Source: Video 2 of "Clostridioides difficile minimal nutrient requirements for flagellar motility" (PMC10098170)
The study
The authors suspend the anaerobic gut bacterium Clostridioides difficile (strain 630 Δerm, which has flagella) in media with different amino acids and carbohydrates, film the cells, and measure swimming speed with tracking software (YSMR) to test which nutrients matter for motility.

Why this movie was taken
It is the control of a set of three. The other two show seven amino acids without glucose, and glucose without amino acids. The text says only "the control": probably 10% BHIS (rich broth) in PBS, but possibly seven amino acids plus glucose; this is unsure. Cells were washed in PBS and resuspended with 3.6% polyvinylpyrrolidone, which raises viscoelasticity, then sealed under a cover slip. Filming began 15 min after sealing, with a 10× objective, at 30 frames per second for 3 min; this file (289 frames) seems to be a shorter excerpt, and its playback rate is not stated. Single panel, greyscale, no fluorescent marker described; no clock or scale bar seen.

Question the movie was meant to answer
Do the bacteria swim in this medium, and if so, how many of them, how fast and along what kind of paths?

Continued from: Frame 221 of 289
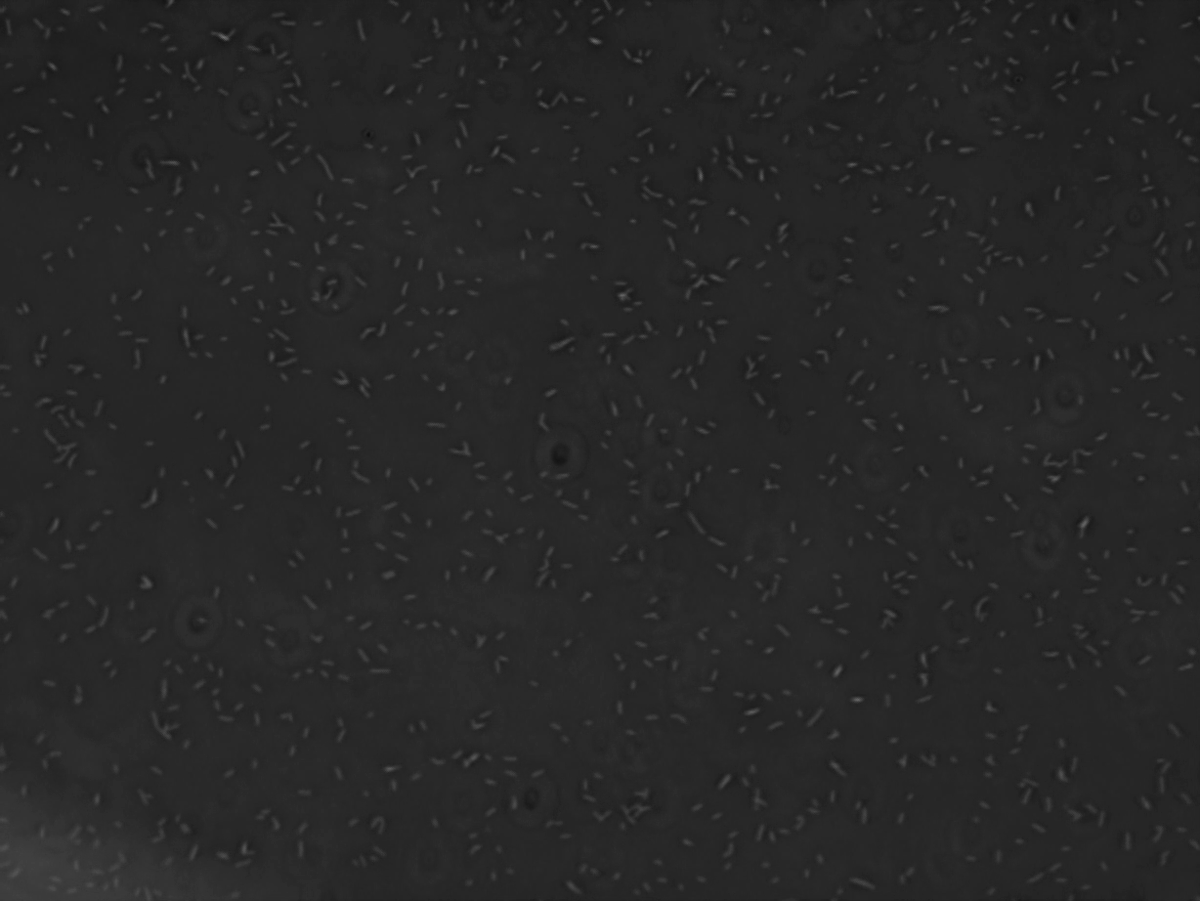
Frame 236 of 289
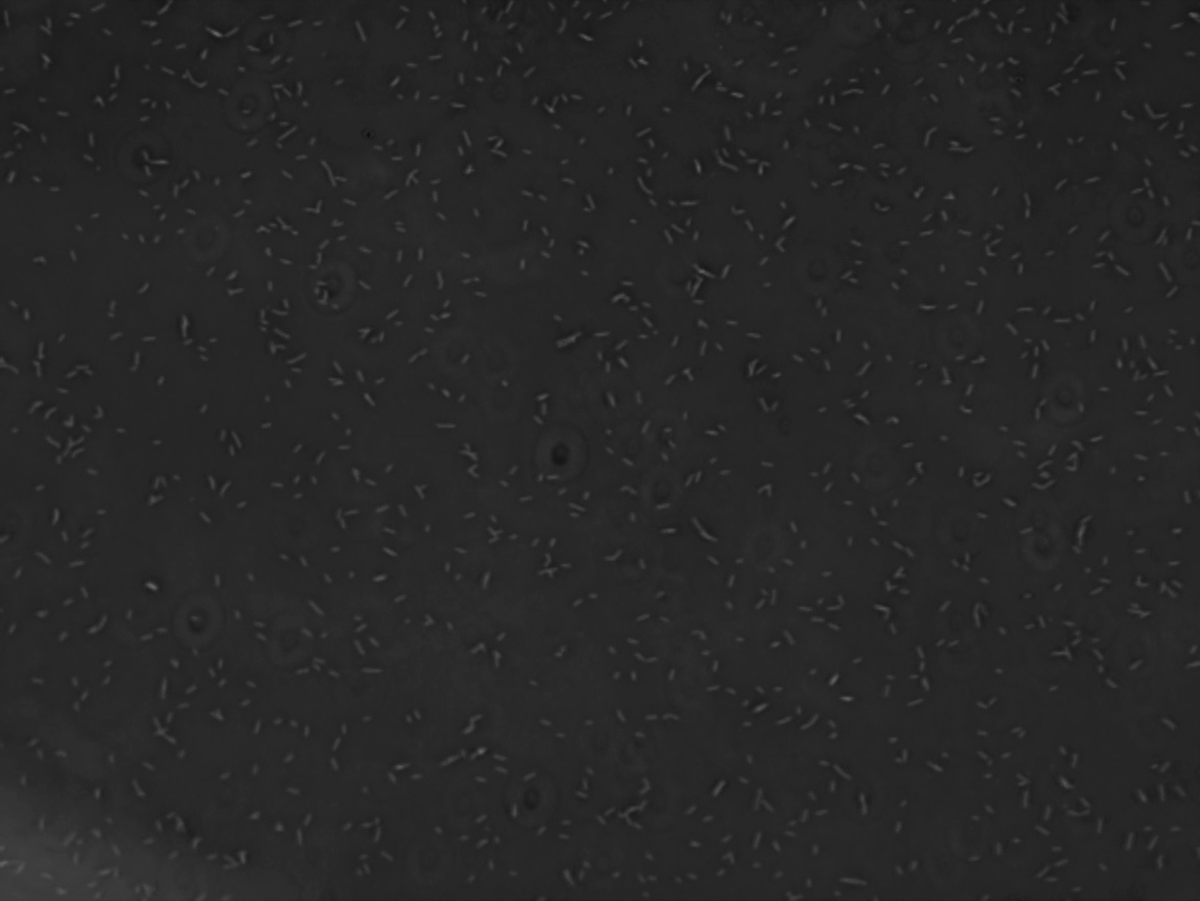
The *C. difficile* swimmers remain energised: about four in five rods travel without collective slowing. Rods in the same neighbourhood gain ground along their own axes in opposite directions, which bulk flow would not produce, and the drift shared by the whole field is only a few percent of the swimming speed.

The stacked outlines that had looked like an arc now loosen. The upper one lengthens and then shows a gap as its members slide apart, and the lower knot opens as one short rod moves out sideways. They were overlapping swimmers, not a chain doubling back at a flexible junction. The reverse happens nearby, where a flat rod and several short ones converge into a branched figure.

A long curved rod keeps its continuous outline while a short swimmer lies against its upper end, so together they resemble a hairpin. The long member is probably a single long cell or two unseparated sisters; the short one is more likely a visitor. Overlap of this kind can hide a cell entirely and would make a count of outlines too low.

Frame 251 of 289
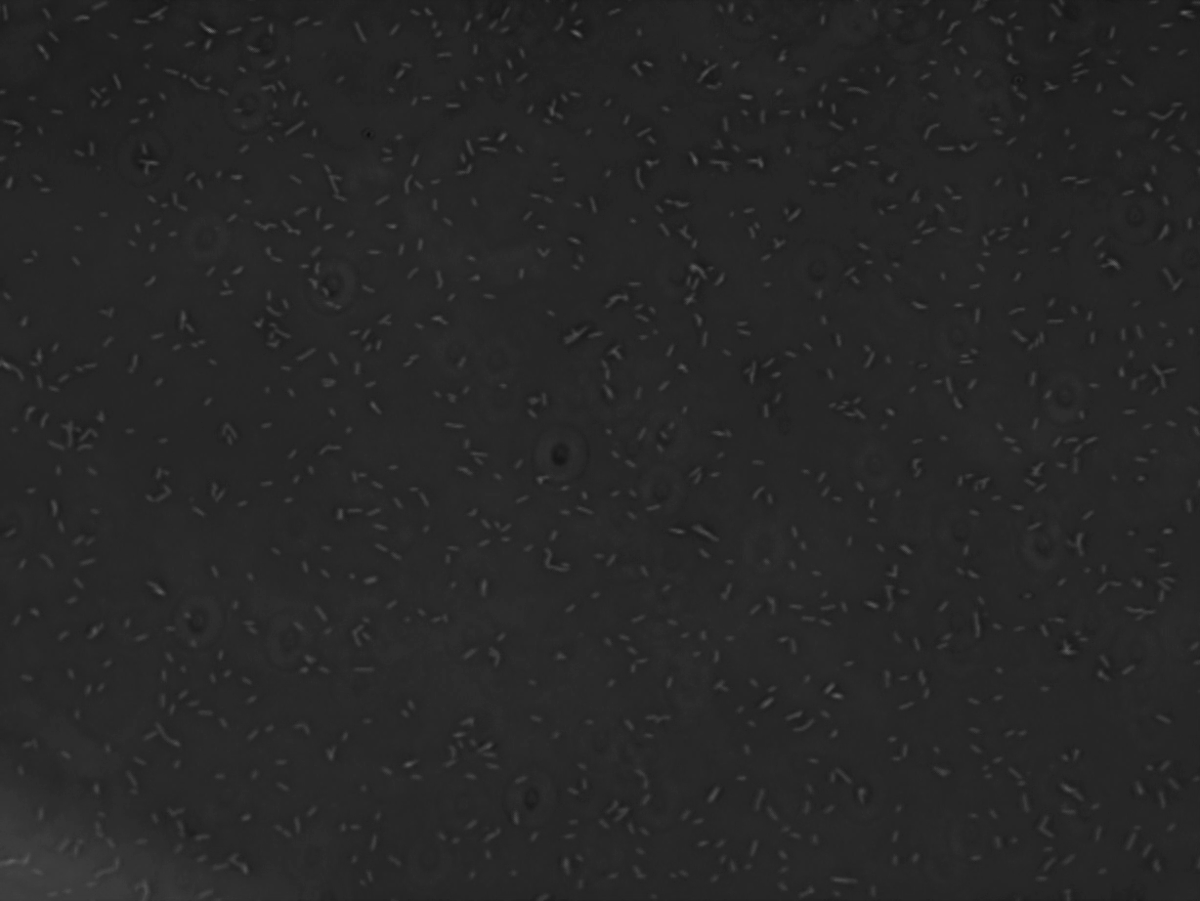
The *C. difficile* swimmers remain energised: about four in five rods again travel on mixed headings, without collective slowing.

The apparent groups keep changing through arrivals and departures. Several rods converge on the branched figure until it becomes a compact, bright knot; the separate bodies can be followed into it, so the arms are swimmers closing on one another rather than one attached group drawing in. In the nearby hairpin, the short cell lying against the upper end of the long curved rod slides away from that end, leaving one long upright profile. The hairpin therefore closed because a visitor left, and the long rod itself, which keeps its outline, is the better candidate for an undivided pair.

Folding is not universal. A figure of crossing rods elsewhere separates into an end-to-end pair and a rod lying apart, and the knots that form do so at about the pace of ordinary swimming. Flagellar torque across flexible links is not needed for any of these, although touching bodies may turn one another slightly.

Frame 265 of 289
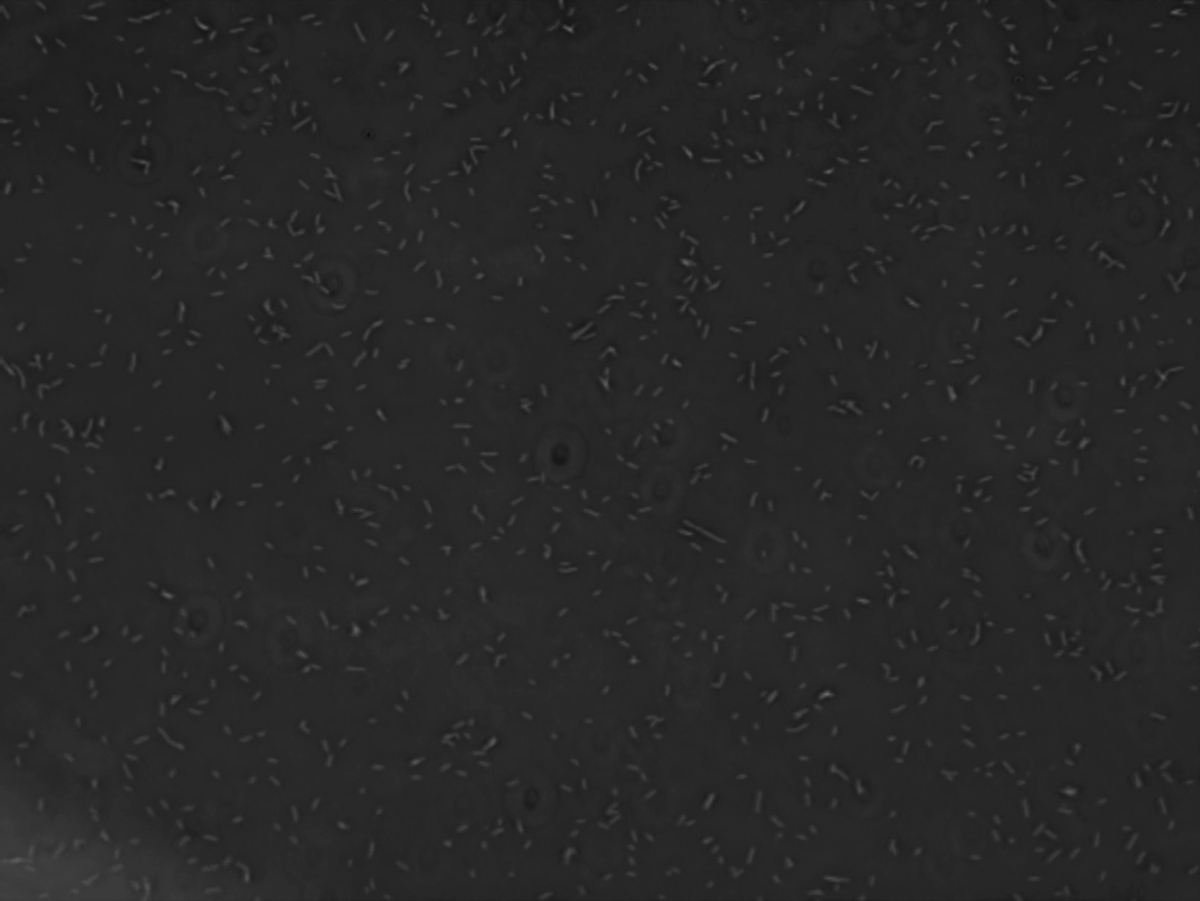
The *C. difficile* swimmers remain energised: about four in five rods again travel on mixed headings, without collective slowing.

The clearest event is a long line that appears where two rods had lain across each other. A thick outline lengthens step by step into a much longer, thinner one beside a shorter parallel rod. Growth is far too slow for this; the two overlapping rods slide along their axes until they lie end to end, so the line is a moment in a passing encounter.

A compact knot opens in the same interval into several roughly upright, separate rods, showing that the crowd of swimmers that formed it is dispersing. Elsewhere two rods that had crossed draw apart, while others converge into a bright wedge near a short upright rod. The mixture of opening and closing shapes needs only independent headings in a crowded layer. Contacts of different strength could modify it, but nothing here shows a lasting bond, and cells that remain together as one continuous curved outline are few.

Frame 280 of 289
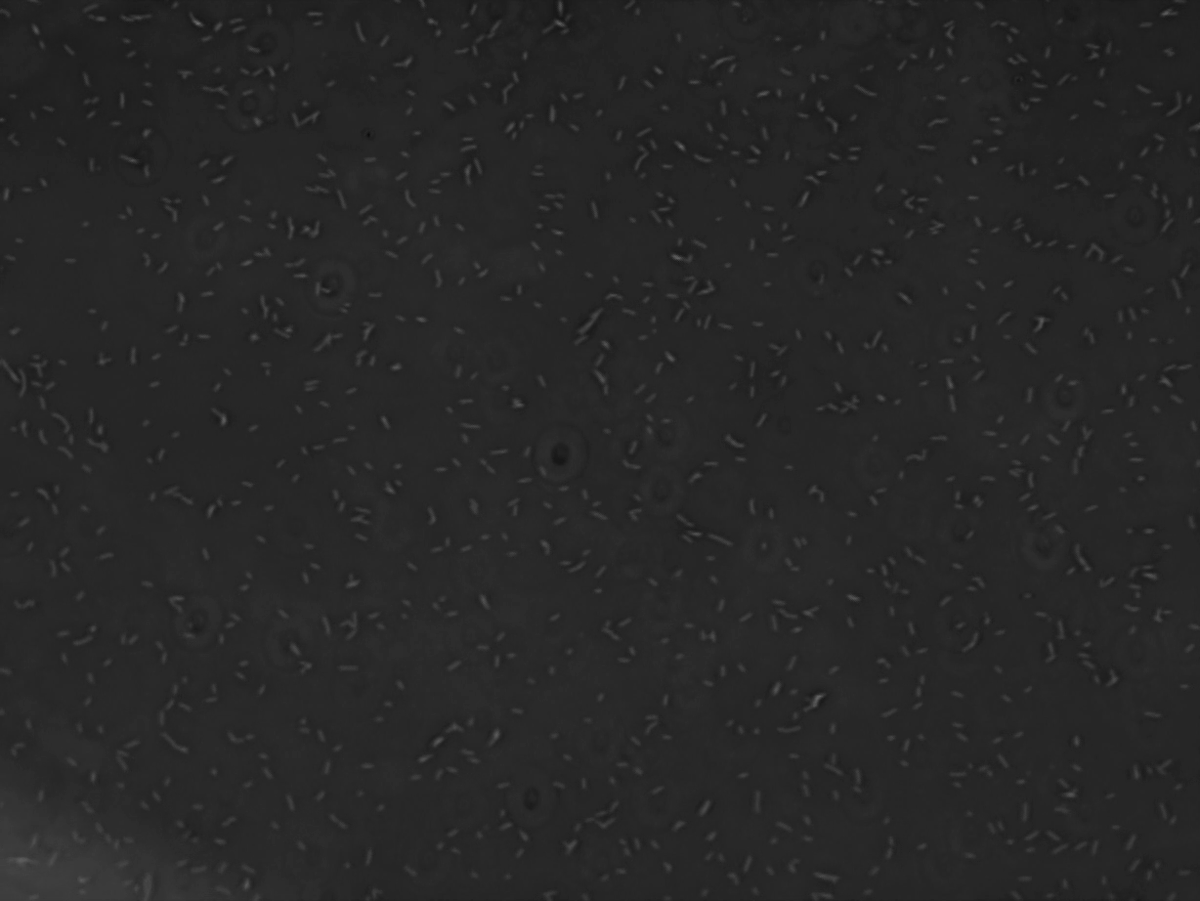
The *C. difficile* swimmers remain energised to nearly the end of the excerpt: about four in five rods keep travelling on mixed headings, at the same typical speed as in the earlier intervals, with no collective slowing.

The very long, thin line breaks up. A gap opens between its two rods and widens as they move apart, and another bright short rod then comes between them, so that a row of separate cells briefly stands in for the line. It was two swimmers in passing, not a lasting end-to-end chain. A bright wedge elsewhere opens into a longer profile as its overlapping cells slide apart, and one of them then lies nearly in line with an upright rod and a long bent rod below it, making a broken, wavy row.

Such alignments come and go on the time a cell needs to cover a body length or so. Sustained motility fits a fuelled control. Since cells of this strain did not swim in the same polymer without nutrients (PMC8333305), supplied nutrients are a better explanation than internal reserves.

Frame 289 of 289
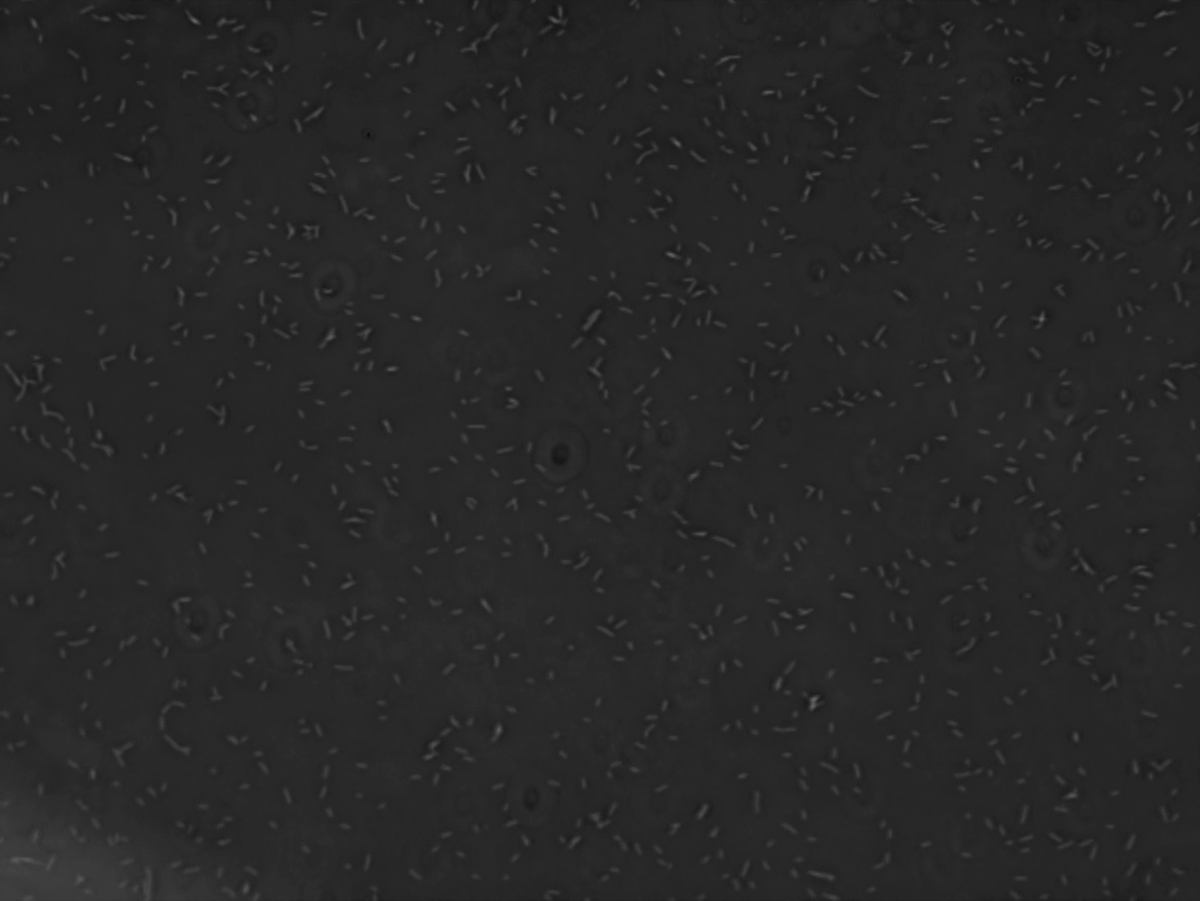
The *C. difficile* population is still swimming when the excerpt ends: about four in five rods that can be followed still travel, at an unchanged typical speed, so their motors have stayed powered throughout.

The last shapes are again made by traffic. A broken, wavy row becomes an open C as two short rods slide into line above an upright rod and a long bent rod. The gaps between them stay visible, so the C is an arrangement of separate cells and not a chain bowing under flagellar torque. Close by, several rods meet in a three-armed figure. The row left by the very long line spreads further into separate rods, which removes it as an example of end-to-end linkage.

The control therefore supports vigorous, independent swimming by most cells, with a minority that turn or drift without travelling. Only long continuous outlines that keep their form while moving remain likely undivided cells. The control alone cannot say which nutrient matters; that needs the nutrient-limited movies.

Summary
*Clostridioides difficile* rods swim by rotating flagella spread over the body, driven by ion flow through membrane-bound motors. Fermentation must sustain that ion gradient. In earlier work this strain did not move in the same polymer without nutrients (PMC8333305), so the medium, more than internal reserves, probably fuels the swimming. If the file kept 30 frames per second, it covers about 9.6 s; the speeds obtained on that assumption match published ones.

From the first interval to the last (frames 1–289), about four in five cells that could be followed travelled, at a steady typical speed and without collective slowing. They moved nearly along their own axes. Neighbours often swam in opposite directions, and the drift shared by the field was only a few percent of the swimming speed, so flow does not explain the motion. The long rods that seem to creep move about as fast as the others; they merely cover a smaller part of their own length.

Most bent, forked or star-shaped groups were swimmers crossing or lining up, such as the zigzag of frames 182–206, the long line of frames 257–265 and the open C of frame 289. In about 1 s almost nine in ten large clumps were gone from their places.

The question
The bacteria clearly swim in this control. About 80% travel; of those followed for 3 s or more, roughly 78% made net runs, 2% circled tightly, 9% moved without getting far and 6% hardly moved, the rest being intermediate. Long-followed tracks are a selected sample, so these shares are approximate.

The typical speed, counting all cells, is about 1.5 body lengths per second, or roughly 7–9 µm/s if cells are 4.3–5.7 µm long. Published medians in 3.6% polymer are 6–13 µm/s (PMC8333305). Paths are nearly straight or gently curved, with a typical straightness of 0.98 over 3 s. No clear reversal was found: most candidates inspected were crossings where two cells swapped identity. This fits the known long back-and-forth runs, most lasting 10 s or more. Headings span all directions, with a modest preference for one side that shared drift does not explain.

Measured the same way, about 6% of cells in one of the paper's other two movies and fewer than 1% in the other moved this fast. Nutrient supply therefore matters greatly, though which movie lacks which nutrient was not established here.

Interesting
First, absolute speed hardly depends on body length: outlines differing about threefold in length move at nearly the same speed (all intervals). Extra flagella on longer bodies may pay for their extra drag. Confidence in the measurement is high, in the cause low. Staining flagella on tracked cells would test it.

Second, about one cell in five does not travel, and some of these are isolated short rods that turn or drift in place. Missing flagella, a collapsed ion gradient or contact with the glass could explain this. Flagellar genes are phase-variable in *C. difficile*, but strain 630 is mostly in the ON state (PMC10889297), so that is a less likely cause. Confidence is moderate. Flagellar and viability staining of the same cells would separate these.

Third, one long upright rod near the top edge stays within a fraction of its length all through, but turns by about 40 degrees between frames 1 and 109 and then only wavers. It is therefore probably not stuck along its whole length; it may be inactive, or held at one point. Confidence is low. Longer filming with beads to show local flow would help.

